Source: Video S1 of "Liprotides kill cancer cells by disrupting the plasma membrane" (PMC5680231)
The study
The authors make liprotides, complexes of the milk protein alpha-lactalbumin with oleic acid, at 20 °C (lip20) or 80 °C (lip80), add them to cultured human cancer cells and study how the cells respond.

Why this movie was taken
It follows MCF7 human breast adenocarcinoma cells given lip20 at time 0 (52 µM in the video legend; the related still-image figure says 42 µM). Both dyes were added before treatment. Green is FM1-43, a dye that binds the plasma membrane and can label internal membranes if it gets into a cell. Red is Hoechst-33258, a DNA dye described as essentially unable to cross an intact plasma membrane. Single panel, widefield fluorescence time-lapse, 20x objective, one image every 15 s, 241 frames; the printed clock (min:s) runs from 00:00 to 60:01. No scale bar is given. The file was matched by its number and caption; other videos in the set use the same dyes.

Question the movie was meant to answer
Does the green or red signal of the cells change during an hour with lip20, and if so when, where and in how many cells?

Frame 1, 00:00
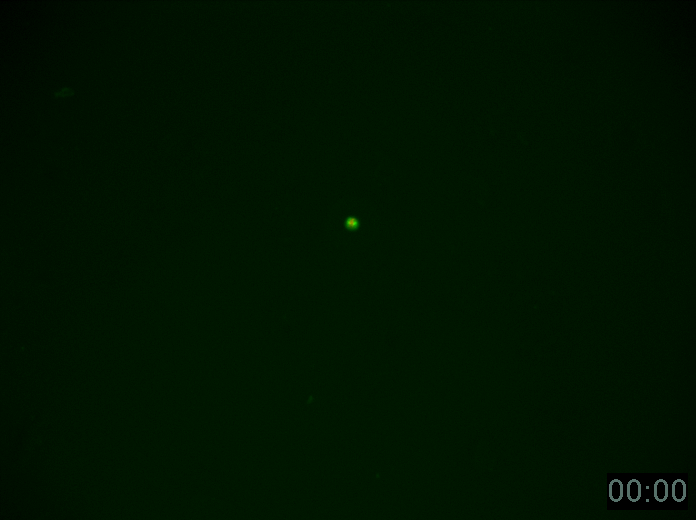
MCF7 cells are breast carcinoma epithelial cells that normally grow attached to the dish, each sealed by a lipid bilayer that holds ion gradients and keeps charged molecules out. The two dyes report on that barrier. FM1-43 is amphiphilic, fluoresces weakly in water and brightly in lipid, and in an intact cell inserts into the outer leaflet, reaching inner membranes mainly by endocytosis. If the barrier fails, it can flood the much larger area of internal membranes, while Hoechst-33258 reaches the DNA. Lip20 carries oleic acid on alpha-lactalbumin; related complexes such as HAMLET are known to transfer oleate into membranes and perturb them. The movie tests whether lip20 does so here, and whether both dyes enter together.

At time 0 the population appears intact. Most cells are barely detectable even after brightening, showing only faint outlines and scattered FM1-43 specks (endosomes or debris), with no visible Hoechst-stained nuclei, so I cannot count them reliably. One cell is the exception: Hoechst labels a small, compact nucleus surrounded by strong FM1-43 signal. That cell was probably dead or leaky before lip20 could act, so it serves as an internal example of permeabilised staining rather than a response to treatment.

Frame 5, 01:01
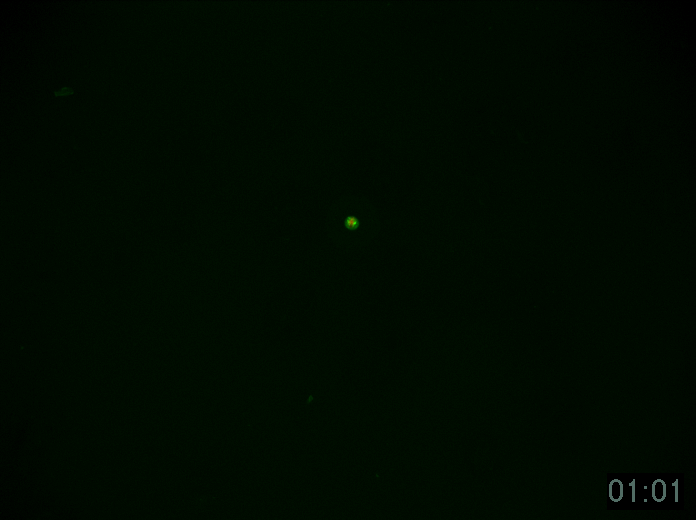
The MCF7 cells still hold their barrier one minute into lip20. No new nucleus has stained with Hoechst, and no cell has filled with FM1-43; the only doubly stained cell is the one already leaky at time 0. Several other cells now show as faint, broad shadows against the medium, which fits intact cell bodies that displace or exclude fluorescent solution.

What did change is the diffuse FM1-43-channel signal across the field, which falls steadily, with the largest drop in the first 15 s. Because no cell brightens in return, this is not evidence of dye moving into cells. The added lip20 may be mixing and diluting the dye, or FM1-43 associated with oleate particles in the medium may be redistributing; bleaching or a camera or lamp drift could look the same. Oleate may already be transferring into the plasma membranes, but any such early step has not yet let visible amounts of either dye through.

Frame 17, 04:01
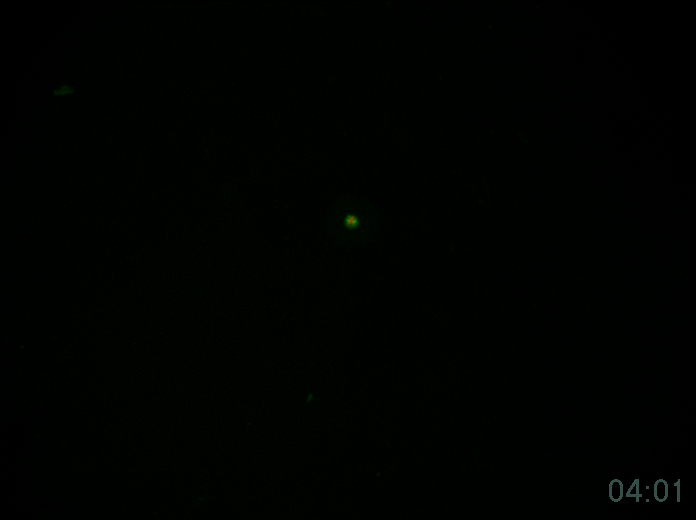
The MCF7 cells still keep both dyes out four minutes into lip20. No further nucleus has stained with Hoechst, no cell body has flooded with FM1-43, and the cell that was leaky from the start remains the only doubly stained one. Any oleate already in the membranes has not opened a detectable route to DNA.

The diffuse FM1-43-channel signal keeps falling, unevenly, with a pause near 02:00, while dye-bound debris stays about as bright. A dimmer lamp alone would dim both, so dye leaving solution or oleate particles is more likely, though a shifting camera baseline is also possible. The cells' shadows fade along with the medium, which supports the idea that their bodies displace fluorescent fluid.

A few small, faint bodies now stand slightly above their surroundings. They are probably membrane or cell fragments already carrying FM1-43 and unmasked by the darker background, since several were faintly visible earlier; slight dye uptake cannot be excluded.

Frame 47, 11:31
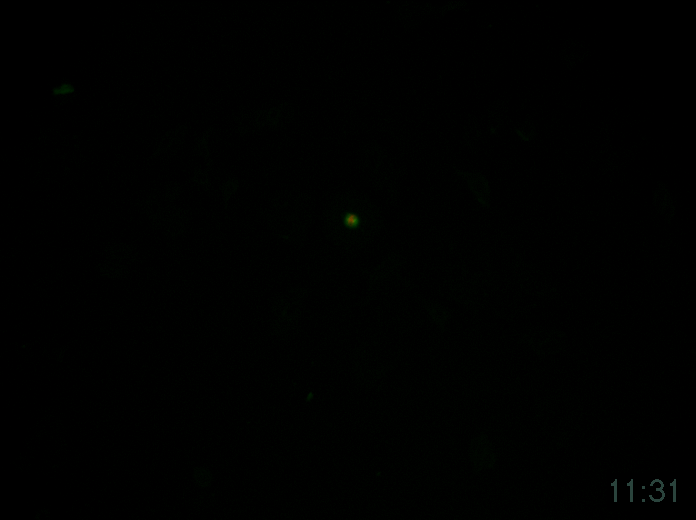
Many MCF7 cells are now slowly gaining FM1-43, while their nuclei still show no Hoechst. Roughly twenty cell bodies have risen above the medium. A few spindle-shaped or compact cells lead from about 06:30, and broader, flatter cells follow between about 07:45 and 10:15. A darker background alone does not explain this, because the medium was about as dark at 05:16, when most of these cells were still invisible. The faint bodies I called probable fragments at 04:01 are better read, at least in part, as whole cells at the start of this rise.

The signal is diffuse, with darker centres in some cells that are probably unstained nuclei, so the dye is likely in the plasma membrane and perhaps cytoplasmic membranes. Oleate may be loosening the bilayer enough for FM1-43 to insert or cross, but ordinary endocytosis over minutes could also contribute, and there is no untreated control here. The gradual, weak gain without Hoechst argues against outright rupture.

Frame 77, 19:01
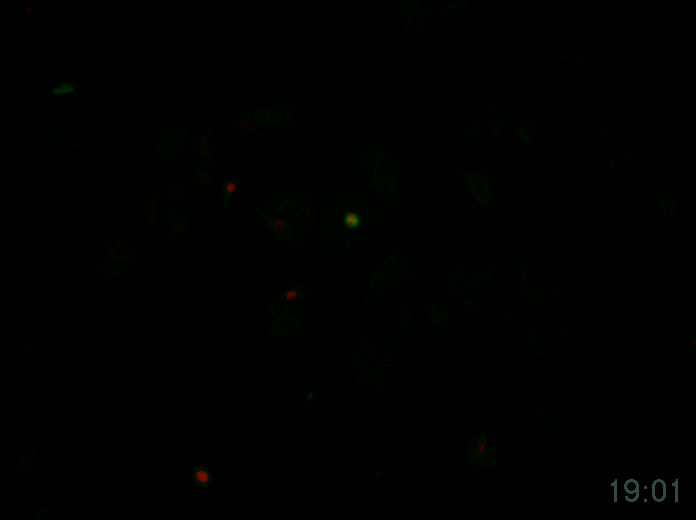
The plasma-membrane barrier is now failing to Hoechst as well, cell by cell. A small rounded cell goes first: its nucleus has a nearly complete labelled rim at 14:01, still a dark centre at 15:16, and is fairly even only by about 16:16, when it holds half its later signal. A few nuclei follow faintly around 15:16 to 16:31. By 19:01 about twenty show Hoechst, but only about nine clearly; the rest carry a weak rim that has strengthened slowly for minutes. So a slow seep probably precedes the faster filling. Some nuclei fill from one side as a crescent, which suggests dye arriving through a local breach and being captured by the first DNA it meets; the rounded cell's near-complete rim fits entry from many directions equally well.

FM1-43 keeps rising even in Hoechst-negative cells, outlining dark nuclei, and climbs faster in the rounded cell as its nucleus stains. Yet one of the brightest early spindle cells still excludes Hoechst, so FM1-43 gain alone does not set the time of failure. Probably oleate accumulates until each membrane crosses its own threshold.

Some "cell bodies" I counted at 11:31 were groups: they now resolve into separate cells, through better contrast, retraction, or both.

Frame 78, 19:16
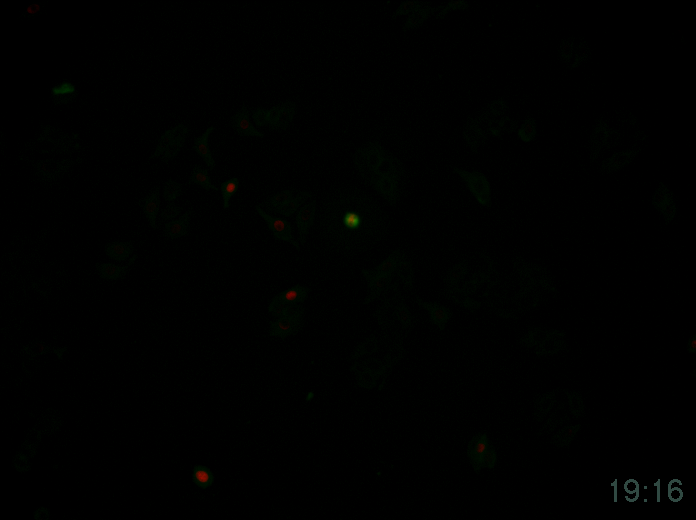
The leaking MCF7 cells keep taking up Hoechst, and even 15 s is enough to see the dye build up in nuclei that were only partly labelled. In the spindle cell near the centre, the labelled nuclear rim strengthens around a still dimmer middle. In the lower cell of the pair below it, the one-sided crescent becomes clearer without spreading across the nucleus. Several weak nuclei in the upper-left group also gain a little, whereas the cell that was leaky from the start barely changes.

A freely diffusing small dye should cross a nucleus in about a second, so this slow filling suggests that a limited trickle enters through the membrane and the outermost DNA captures it first. The crescent still fits one-sided entry, but the near-complete rim need not mean a local breach; peripheral heterochromatin could contribute. FM1-43 around the nuclei that have only just begun to load, including the crescent cell, rises by about a quarter, roughly twice the flicker shared by the other cells, so both dyes probably use the new leak. The bright spindle cell to the right still excludes Hoechst.

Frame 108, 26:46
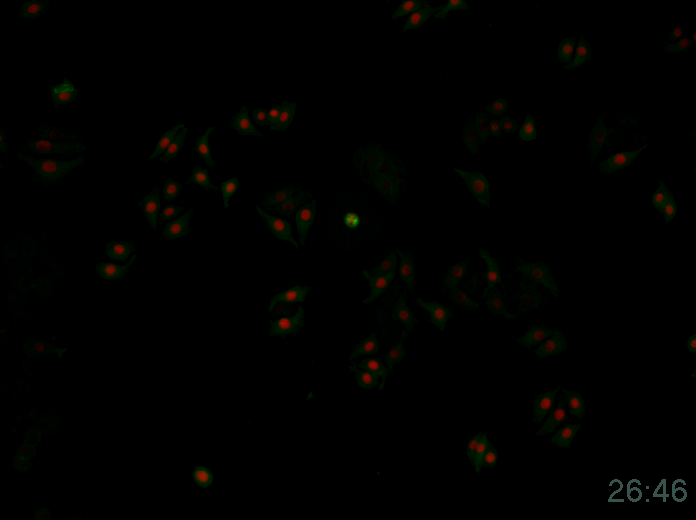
The MCF7 cells are now losing their barrier to Hoechst across most of the population, rising from about twenty labelled nuclei, many faint, to roughly seventy. Failure remains individual: in the central group, one neighbour stains by 20:31 while two others are only faint at 26:46, and several cells toward the left edge still exclude Hoechst. The FM1-43-rich spindle cell holds out until about 24:00; its nucleus shows a trace then, loads from one side by 25:31 and is about half labelled at 26:46, which supports separate thresholds for the two dyes. The earlier crescent is filling by 20:31 and its nucleus is nearly uniform by 21:46, so partial labelling was an early stage of entry.

FM1-43 strengthens in the cell bodies as or after their nuclei label, and its typical rate of gain rises two- to threefold once Hoechst enters, probably because the leak admits it to abundant internal membranes. The first rounded cell gains FM1-43 while its Hoechst stays nearly steady, perhaps near saturation. Several neighbours look narrower and separated by clearer gaps, suggesting slight retraction of about a tenth in area, though brighter staining also sharpens their edges. The bright streak at upper left, beside a newly stained nucleus, probably lies on a cell.

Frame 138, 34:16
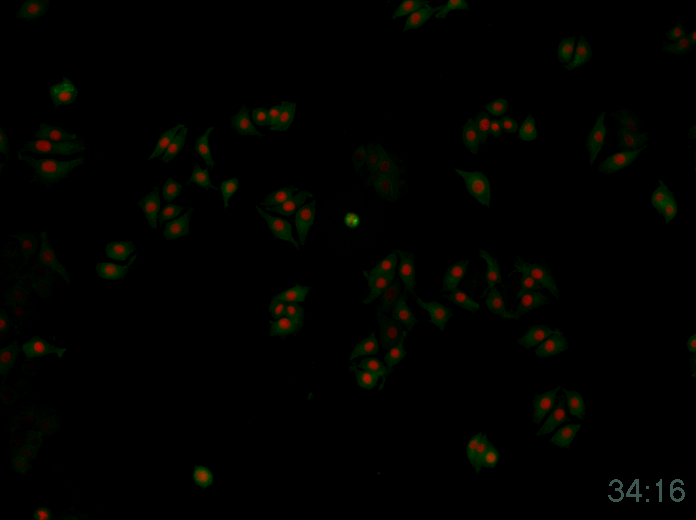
More of the resistant MCF7 cells are now becoming permeable, bringing the Hoechst-labelled nuclei to roughly ninety, some still faint. The two delayed cells in the central group are well labelled by about 29:16 to 30:31. Between the lower central pair, two more nuclei show partial labelling by 30:31 and look much more evenly filled by 34:16. In the cohesive patch above the originally leaky cell, however, Hoechst has crept up for over six minutes and is still weak, and the left-edge groups are only beginning to stain. So cells differ in when they leak; the patch's faint nuclei may have smaller leaks or may simply be at an earlier, slow-seeping stage. Tight contacts might limit the membrane exposed to lip20, though other clustered cells failed early.

Nuclei that filled earlier change little, probably nearing a Hoechst plateau, while FM1-43 keeps strengthening in their cell bodies, consistent with continued loading of abundant internal membranes. The cells largely keep their outlines and positions, so this looks like membrane permeabilisation without visible cell disintegration.

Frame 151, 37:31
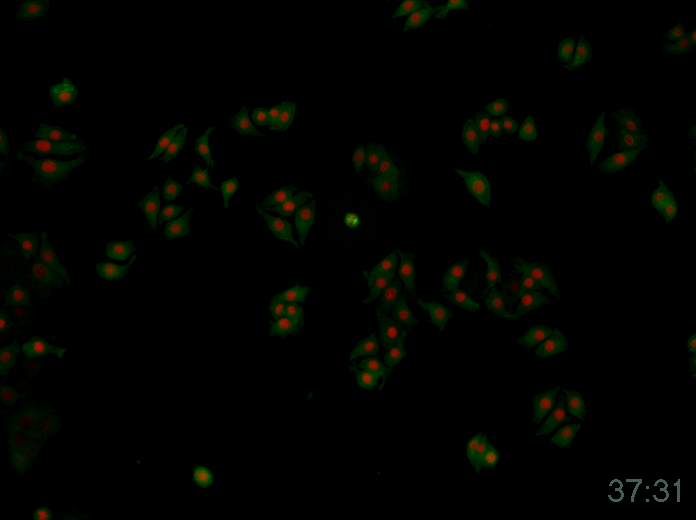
The barrier is now giving way in the MCF7 cells that had held out or leaked only weakly, bringing the Hoechst-labelled nuclei to roughly a hundred. In the cohesive patch above the originally leaky cell, all four clear nuclei strengthen, from soon after 34:16 in three of them and from about 36:00 in the lowest, while FM1-43 brightens in the same cell bodies. Their faint staining was thus an early stage, followed by faster entry. Probably the lesions grow or multiply as oleate accumulates. The neighbours' similar timing could reflect shared exposure or contacts, which the movie cannot separate.

Two late cells in the lower central chain are well labelled by about 36:01, and a nucleus in the group to their right becomes clear only around 37:01. Several left-edge cells are still only weakly labelled. Nuclei stained earlier barely change, consistent with their approaching a Hoechst plateau, and their cells remain in place while FM1-43 goes on rising in them.

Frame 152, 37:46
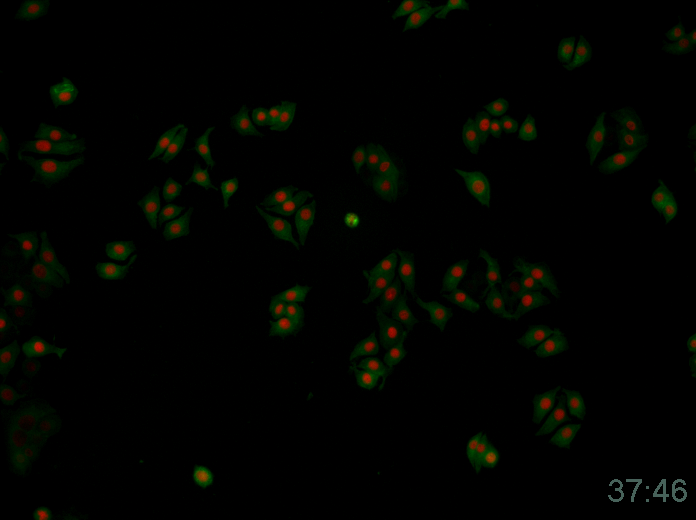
Most of the MCF7 population does not visibly change state in these 15 s, but the late cells are still filling. In the group right of the lower central chain, the late nucleus gains about a quarter in Hoechst, from a weak start, and one small left-edge nucleus gains nearly half, while the settled nuclei shift together by about 5%, which is flicker. In the cohesive patch above the originally leaky cell, the lowest nucleus gains slightly more than that, so its loading is slowing but not finished. No cell body gains FM1-43 in a clear step beyond the shared flicker.

The contrast with 19:01 to 19:16 is therefore one of numbers: then many nuclei were loading, now only the last few are. Most nuclei are near a plateau, either because DNA sites are filling or because free dye inside has nearly equalised with the medium. The late cells' bodies are also poor in FM1-43, consistent with a leak that has only just opened, although flat, spread cells would also look dimmer in widefield.

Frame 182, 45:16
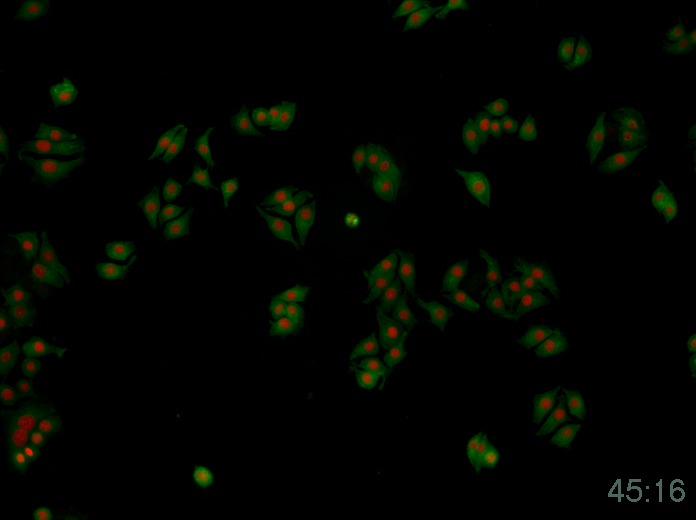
The last large cohesive groups of MCF7 cells are now losing their barrier to Hoechst, mainly along the left edge. In the lower-left patch, two very large nuclei lead by about a minute and are plain by 39:01, and two compact nuclei start soon after. All four are about half loaded between 40:00 and 41:16, and one neighbour lags to about 43:00. Each takes roughly six minutes to load, so neighbours fail close together but not in unison. The large nuclei are two to three times the usual area, which suggests extra DNA, perhaps polyploidy. The compact nuclei end up brightest, one as a short bar. That suggests dense DNA, perhaps a metaphase plate or condensed chromatin, but no division or condensation is seen here.

Above the patch, one small cell is well labelled by about 40:16, while another appears only around 41:31. The late nucleus right of the lower central chain has also filled. FM1-43 rises in these bodies too, so their earlier dimness was at least partly limited entry, not just flatness.

Cells that leaked earlier mostly hold a Hoechst plateau and stay in place, although FM1-43 has risen by a further third or more in most of their bodies, so loading of internal membranes goes on long after the DNA signal has levelled.

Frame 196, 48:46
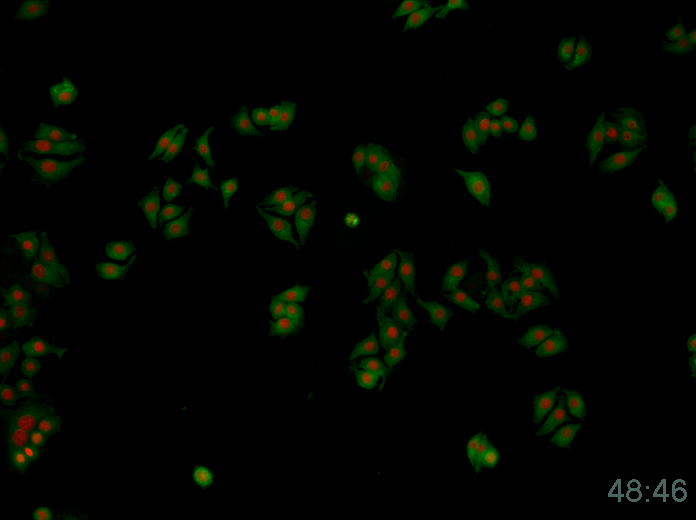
A few MCF7 cells that had stayed nearly invisible among leaky neighbours are now losing their barrier. The clearest lies inside the upper-right group. Its nucleus is only a trace at 45:16, strengthens through 46:31, holds about half its final Hoechst by 47:01 and nearly all by 48:46, while FM1-43 in its body rises more modestly. Filling takes about three and a half minutes, roughly half the time many earlier cells needed, although this cell resisted lip20 for 45, which again fits a long build-up followed by rapid entry once its membrane gives way.

Another nucleus is just becoming visible at the left side of the patch above the originally leaky cell, and several dim ones persist among the left-edge cells. Some dark spaces between cells therefore held intact, unstained cells, so the gaps I read at 26:46 as possible retraction were not all empty. Being enclosed by neighbours may have limited these cells' exposure, but intrinsic resistance is equally possible.

Most other cells hold their Hoechst plateau and remain in place.

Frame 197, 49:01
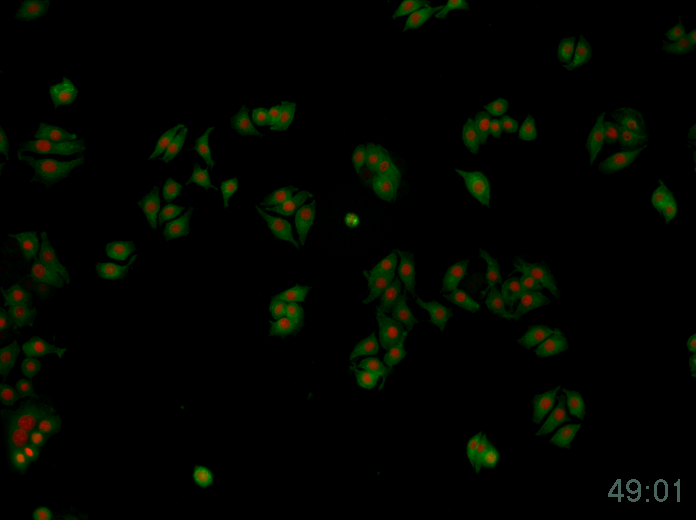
Three late MCF7 cells are in the act of losing their barrier, and 15 s is enough to see it. The faint nucleus at the left side of the patch above the originally leaky cell gains about half again in Hoechst, so its membrane has passed from a trickle to faster entry, although its body remains poor in FM1-43. Two small left-edge nuclei also gain while the settled nuclei shift down together by about 2%, which is flicker rather than dye loss. That these distant cells accelerate in the same moments is more likely chance than a shared trigger, since their earlier seeping differed.

Everywhere else the population holds its state. The steady nuclear signal fits a plateau, but it cannot show whether the membranes are still open: Hoechst held on DNA could remain even if a leak had resealed. The leaky cells still keep their outlines and places, so any internal scaffold and attachments holding them there have not visibly given way.

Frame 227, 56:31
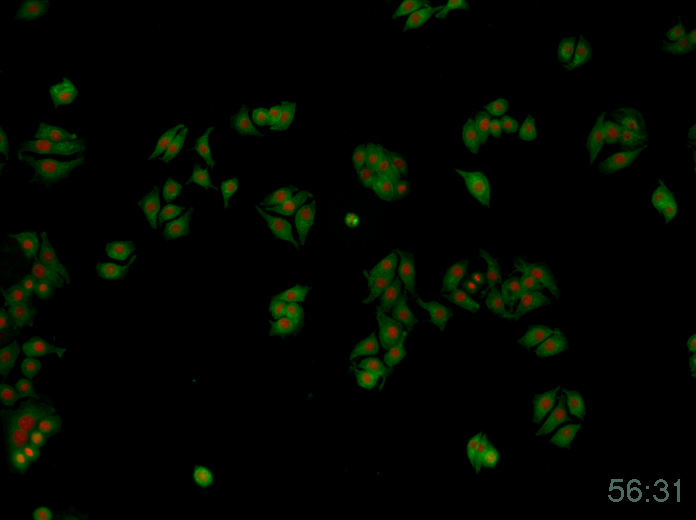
More hidden MCF7 cells are losing their barrier, again in individual steps of three to four minutes. The cell at the left of the patch above the originally leaky cell fills with Hoechst by about 51:31. Two cells on that patch's right side follow, faint at 52:46 and clear by 54:01. They border open medium, so enclosure by neighbours alone cannot explain late failure; intrinsic membrane resistance or repair gains weight. Two small left-edge nuclei also fill by 52:46, only about half a minute apart. Beside them, four nuclei are still barely labelled and creep up slowly in bodies poor in FM1-43, so a few cells continue to resist.

In the dark gap right of the lower central chain, two compact chromatin masses that were barely traceable before brighten together from about 52:00 and are the brightest nearby by 55:16. FM1-43, still modest, outlines two small round bodies touching each other, one around each mass. Each mass covers about a third of the area of a usual nucleus. Their closeness and shared timing suggest two daughter cells from a division just before or during exposure, though two unrelated cells with condensed nuclei are possible.

Elsewhere, Hoechst stays near its plateau, FM1-43 still rises and cells stay in place.

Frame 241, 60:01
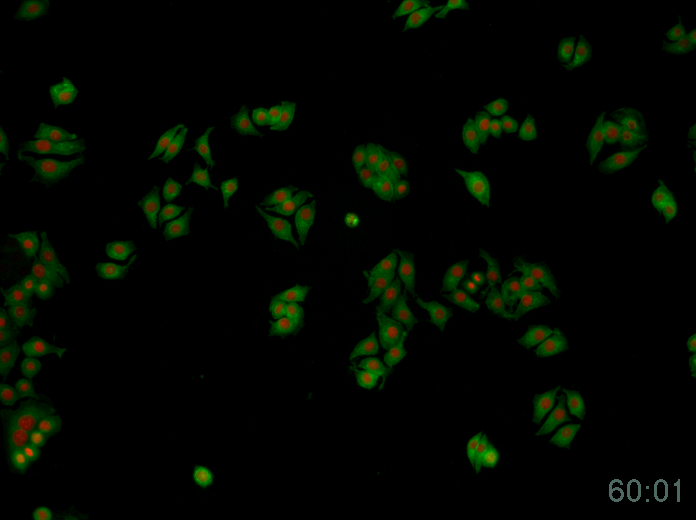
The MCF7 population has nearly finished losing its barrier, with roughly 110 nuclei labelled and only stragglers still changing. One left-edge cell, a dim nucleus in a dark gap at 56:31, roughly doubles its Hoechst and its body more than doubles its FM1-43, so lip20 is probably still pushing an occasional membrane past its threshold at an hour. Four neighbours near the upper left edge remain largely resistant: their nuclei are resolvable but carry only a small fraction of the usual Hoechst and rise slowly, as other cells did before filling.

Elsewhere Hoechst holds steady within flicker, while FM1-43 gains a further 5 to 10% in most bodies, so internal membranes are still loading. The two compact chromatin masses right of the lower central chain stay bright, neither separating nor decondensing. With FM1-43 outlining one small round body around each, they look like daughter cells stopped soon after division, though an earlier arrest or two condensed nuclei remain possible.

Across the hour, FM1-43 gain generally preceded Hoechst entry, and cells failed individually from about 14 minutes onward. They remain in place with recognisable outlines: permeabilised, without visible disintegration. Without an untreated control, the movie alone cannot assign all of this to lip20.

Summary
Intact MCF7 plasma membranes exclude Hoechst and limit FM1-43 to surface lipid and endocytosed membrane. At 00:00 only one cell, leaky beforehand, carries both dyes. The cells admit no visible dye for about four minutes after lip20. From roughly 06:30 they gain FM1-43 gradually while their nuclei stay dark, probably because oleate disturbs the bilayer, although endocytosis could contribute. Hoechst entry begins near 14:00 and proceeds cell by cell: about twenty nuclei are labelled by 19:01, many weakly, seventy by 26:46, ninety by 34:16 and 110 by 60:01. Many nuclei first seep up to a few per cent of their final signal over minutes, then fill in about three to eight minutes, some after resisting for more than 45. The rate of FM1-43 gain rises two- to threefold once Hoechst enters and continues to the end, consistent with access to internal membranes. Hoechst levels off, probably as DNA sites fill or dye equilibrates, then slips by roughly a tenth, partly an imaging effect since the originally leaky cell dims too. The cells keep their places and recognisable outlines, so they become permeable without visible disintegration. Accumulation of membrane damage to a cell-specific threshold would explain this, but the movie does not show oleate.

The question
The movie answers this clearly for dye timing and location, but only partly for cause. Both signals change in nearly all visible cells. FM1-43 rises first in cell bodies (clear by 11:31); Hoechst follows in nuclei, from about 14:00 in the earliest cell, with half the nuclei half-loaded by about 28 minutes. The 00:00 and 19:01 frames show the onset, 34:16 shows widespread labelling with about twenty nuclei still to load, and 48:46 and 60:01 show late failures and near-completion, at roughly 110 nuclei with four left-edge cells still mostly resistant. The fraction is uncertain because unstained cells are almost invisible. The companion movies with the same dyes all contain lip80, so none is an untreated control and lip20 cannot be proved the cause. Dye entry alone does not establish death or the lesion's size: in cervical cancer cells, raised cytosolic calcium alone drives Hoechst-33258 uptake by a KCa3.1-dependent route (PMC7948979). Against that as a full explanation, Hoechst still enters cells given lip80 in calcium-free medium, half-loading at a median of about 23 minutes against 28 with calcium.

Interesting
1. Some nuclei label first as a crescent or rim, then fill over minutes (the earliest from 14:01 to about 16:16; another from 19:01 to about 21:46). Slow entry with capture by the nearest DNA is plausible; peripheral heterochromatin is an alternative. Confidence is moderate. Confocal imaging with a DNA-independent tracer and a permeant chromatin label would separate them.

2. Crowded cells fail later (rank correlation about 0.7 between the number of close neighbours and Hoechst half-time), and nearest neighbours half-load a median of 2.5 minutes apart, against about 7 for random pairs. Two lip80 movies show a similar crowding trend; the shorter, calcium-containing one does not. Contacts, less exposed membrane, local lip20 supply or shared lineage could explain it. Some late cells border open medium, so crowding is not the whole cause. Compare plating densities and contact disruption while tracking labelled oleate and calcium-dependent repair.

3. Unusual chromatin appears in late-failing cells: a compact bar beside two very large nuclei at lower left by 45:16, and a close pair from about 52:00, each in its own small round body and with similar total Hoechst. The pair looks like new daughter cells. Mitotic or newly divided cells might resist lip20, or chromatin might be condensed for other reasons. Confidence is low with so few cells. Synchronised cells with a histone reporter, followed from before treatment, would test this.

